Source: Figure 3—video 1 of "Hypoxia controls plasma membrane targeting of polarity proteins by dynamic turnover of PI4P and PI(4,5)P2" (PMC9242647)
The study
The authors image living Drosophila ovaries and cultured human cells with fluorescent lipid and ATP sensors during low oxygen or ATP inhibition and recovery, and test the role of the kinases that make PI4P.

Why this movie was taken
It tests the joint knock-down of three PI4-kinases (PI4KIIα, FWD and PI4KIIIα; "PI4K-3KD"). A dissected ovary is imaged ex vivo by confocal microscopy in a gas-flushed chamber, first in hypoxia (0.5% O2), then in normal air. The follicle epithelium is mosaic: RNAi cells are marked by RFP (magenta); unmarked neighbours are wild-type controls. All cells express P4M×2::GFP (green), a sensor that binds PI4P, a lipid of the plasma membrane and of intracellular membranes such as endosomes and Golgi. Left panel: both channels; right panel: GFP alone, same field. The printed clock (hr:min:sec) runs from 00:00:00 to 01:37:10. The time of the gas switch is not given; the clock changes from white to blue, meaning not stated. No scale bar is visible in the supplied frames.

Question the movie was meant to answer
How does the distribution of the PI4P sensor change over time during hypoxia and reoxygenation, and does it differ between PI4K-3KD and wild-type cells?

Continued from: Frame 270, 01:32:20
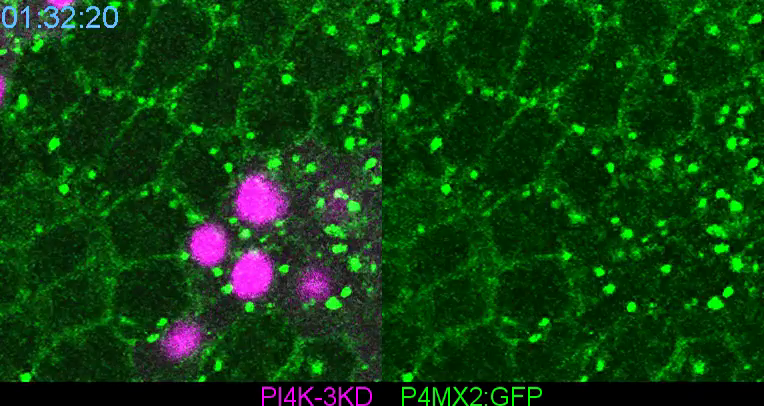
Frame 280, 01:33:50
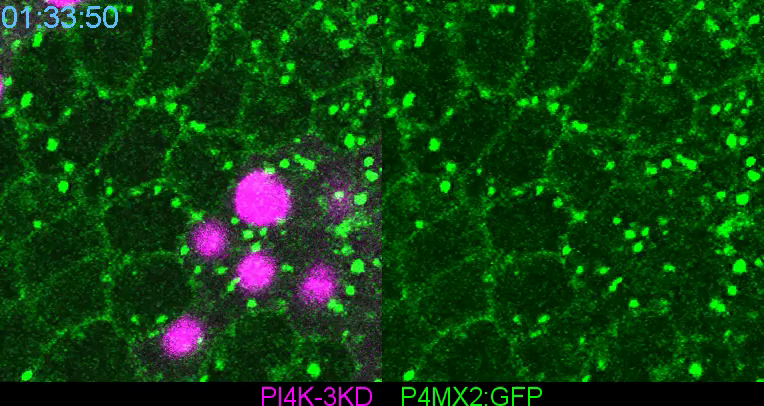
The last wild-type cells to recover keep clearing P4M×2::GFP from their cytoplasm on the clone's far side. Their outlines sharpen and blur between 92:40 and 93:50, but the cytosolic sensor goes on falling and their nuclei hardly stand out as dark any longer. Slow PI4P recovery is therefore still under way there. Other wild-type cells keep a connected plasma-membrane PI4P network without a sustained gain, as expected if synthesis balances consumption, so the two genotypes remain distinct.

PI4K-3KD cells still have bare shared borders and abundant puncta. Beside a weakly RFP-filled nucleus, separate bodies again give way to an irregular patch by 93:20–93:50, so endosomes or Golgi elements probably gather there repeatedly, or drift through the optical section.

Knock-down nuclei change in opposite directions: the largest widens and two weaker ones brighten, while two beside it narrow, one dimming markedly. With no clear RFP gain in the cytoplasm, slight tissue tilt explains this better than import failure.

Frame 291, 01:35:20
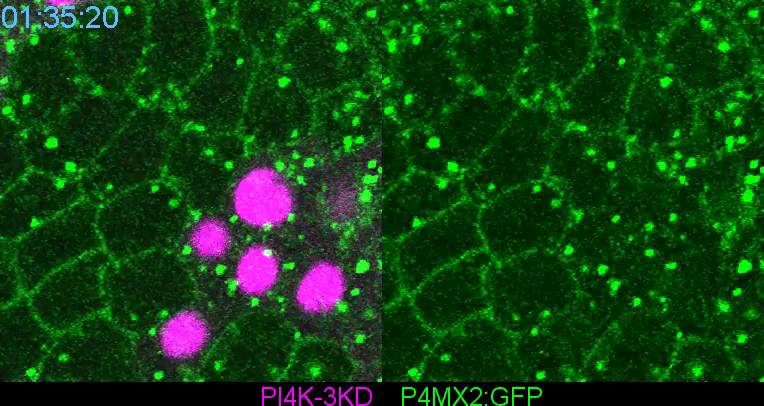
The last wild-type cells have now finished clearing cytosolic sensor, so surface PI4P recovery has reached every wild-type group in view. On the side of the clone opposite the weakly filled nucleus, several cells gain sharp, nearly closed P4M×2::GFP outlines, mostly from 94:30 onward, and by 95:20 their cytoplasm is as dark as that of neighbours that recovered ten minutes earlier. The cytosolic loss indicates a real return of sensor to membranes. The sharpness itself is partly optical, because some knock-down nuclei enlarge over the same period as the optical section shifts toward their midplanes.

The strong nucleus nearest the PI4P-positive patch returns to full size and RFP signal, so its earlier dimming was not import failure. The weakly filled nucleus, which led the refilling, is still faint, yet its surrounding cytoplasm has not gained RFP, so it has probably left the section rather than leaked.

In this sharper section, PI4K-3KD cells still lack clear shared borders, so poor focus alone is unlikely to account for their missing surface pool. Their puncta persist. The irregular patch beside the weakly filled nucleus loosens and shifts, while bodies between the strong nuclei disappear, through movement or by leaving the section.

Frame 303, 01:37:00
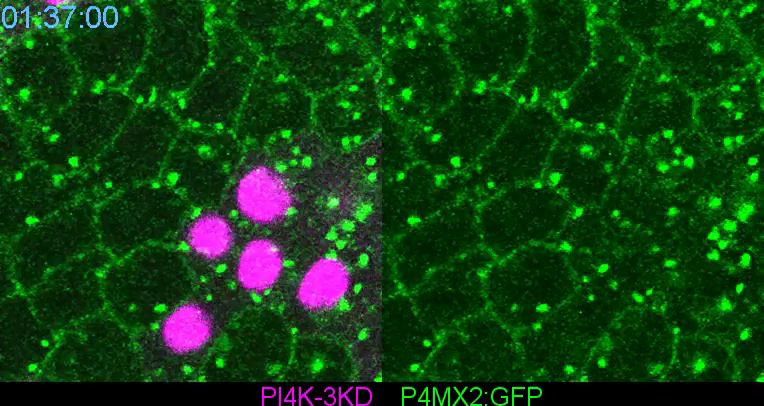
The epithelium ends close to its recovered steady state, while PI4K-3KD cells keep remodelling intracellular PI4P-positive membranes. Beside the weakly RFP-filled nucleus, an irregular patch tightens by 96:20 into a ring of P4M×2::GFP around a dark centre. The ring has opened by 96:30, is a crescent at 96:40 and has become separate compact bodies by 97:00. It may be the limiting membrane of a swollen endosome, but opening within 10 seconds favours small Golgi or endosomal bodies clustered in a circle.

Wild-type outlines next to the clone become more connected, while the farther group that was sharpest at 95:20 softens. Its cytosolic sensor stays low, so this is tissue tilt rather than a new loss of PI4P. Five knock-down nuclei hold strong RFP, so import is maintained, yet their shared borders stay bare. About half an hour after the clock turned blue, the original genotype difference has thus returned: residual kinase activity sustains intracellular PI4P but not a detectable surface pool. Bare borders need not mean that no PI4P is made there. In the same study's recording of these knock-down cells with a PI(4,5)P2 sensor, the surface PI(4,5)P2 signal matches wild type before hypoxia, so any surface PI4P may be converted at once.

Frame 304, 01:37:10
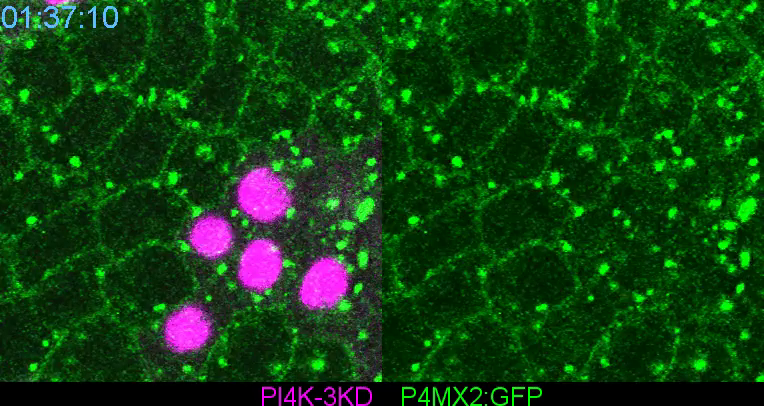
The epithelium does not change state in these last 10 seconds, so the recording ends with wild-type cells holding surface PI4P and PI4K-3KD cells still lacking it along their shared borders. Wild-type outlines beside and beyond the clone turn fuzzier and more broken, but cytosolic P4M×2::GFP does not clearly rise and dark nuclei do not reappear. A slight focus or tilt change is therefore more likely than renewed PI4P loss. The five knock-down nuclei keep their strong RFP, so import continues.

In the knock-down cells, the bodies left from the ring shift and change spacing again, and the separate patch that lay beside the ring becomes a bigger, elongated mass. Endosomes or Golgi elements may be clustering or fusing there, or more of one compartment may have entered the section; 10 seconds cannot tell these apart. Such quick regrouping still fits a mobile cluster better than one stable swollen endosome.

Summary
The follicle epithelium makes PI4P with ATP-using PI4-kinases while phosphatases and PI(4,5)P2 synthesis consume it. At 00:00, wild-type cells hold plasma-membrane PI4P, whereas PI4K-3KD cells have bare shared borders and bright puncta. Nuclear RFP starts leaking within the first 5 minutes and is mostly in the cytoplasm by 17, suggesting energy decline before surface PI4P fails. By 17 minutes, puncta fade and surface sensor rises in both genotypes. Knock-down borders then fail by about 28–33 minutes; wild-type borders weaken by 49 and vanish by 65, leaving P4M×2::GFP cytosolic.

After the clock turns blue, both fluorescent proteins brighten locally at about 67–68 minutes without any membrane gain, and other movies of the study show a similar jump just after their clocks turn blue. This supports reoxygenation, and also means that absolute brightness is not a lipid measure. Wild-type outlines return from about 70 minutes, dip around 75–79, then persist. Recovery crosses the tissue over roughly 25 minutes, the last far-side cells clearing cytosolic sensor by about 95. Knock-down cells regain puncta and nuclear RFP, but not clear shared borders. By 97:10, wild-type borders are close to their starting contrast, but puncta are more numerous. Late dimming of single knock-down nuclei is focus drift, because the cytoplasm around them gains no RFP.

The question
The movie answers the question clearly for the pattern, partly for the mechanism. In hypoxia, surface PI4P is briefly enriched and then lost in both genotypes, earlier in PI4K-3KD cells (00:00 versus 17, 33, 49 and 65–68:30). After probable reoxygenation, wild-type cells rebuild puncta and surface PI4P, whereas knock-down cells rebuild mainly puncta (73:50, 82:50, 97:10). The three kinases are therefore jointly needed for normal surface PI4P before hypoxia and for its recovery. Bare borders do not prove that synthesis is absent: in the companion PI4K-3KD movie with a PI(4,5)P2 sensor, surface signal equals wild type at the start, and returns over ten minutes later than wild type but fully. The little PI4P made may thus be converted quickly. The movie cannot say which kinase matters most. It measures neither ATP nor oxygen, covers one main clone with focus drift, and reports sensor location rather than absolute lipid amount.

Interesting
1. Knock-down cells gain faint surface PI4P at about 12–17 minutes despite kinase depletion. PI(4,5)P2 dephosphorylation could supply it, or sensor released from puncta could reveal an existing low pool. In the companion movies, these cells start with a full PI(4,5)P2 signal and lose it early, and wild-type PI(4,5)P2 falls before PI4P, which fits the first idea without proving it. The gain is fairly certain, the cause is not. Test: image both sensors together in knock-down cells, with 5-phosphatases depleted.

2. RFP leaves knock-down nuclei from about 3 minutes and refills them from about 75–76 minutes, cell by cell, the last starting at about 79 and essentially done by 83:30. Nuclear import may stall and restart with energy. The relocalisation is convincing because cytoplasmic RFP changes in the opposite direction. Test: an import reporter alongside an ATP sensor, in wild-type cells too, with z-stacks.

3. Wild-type recovery is staggered between neighbours, and early cells show a rise, a dip and a modest second rise in surface PI4P. Local oxygen or mitochondrial capacity could set the timing. PI(4,5)P2 resynthesis could cause the dip: in the study's wild-type movie with both sensors, surface PI4P overshoots and then drops by about a quarter as PI(4,5)P2 and the puncta return, although no second rise follows there. The stagger is well supported, the overshoot well, the second rise moderately. Test: track ATP and both lipids per cell, with PIP5K depleted and the gas direction reversed.

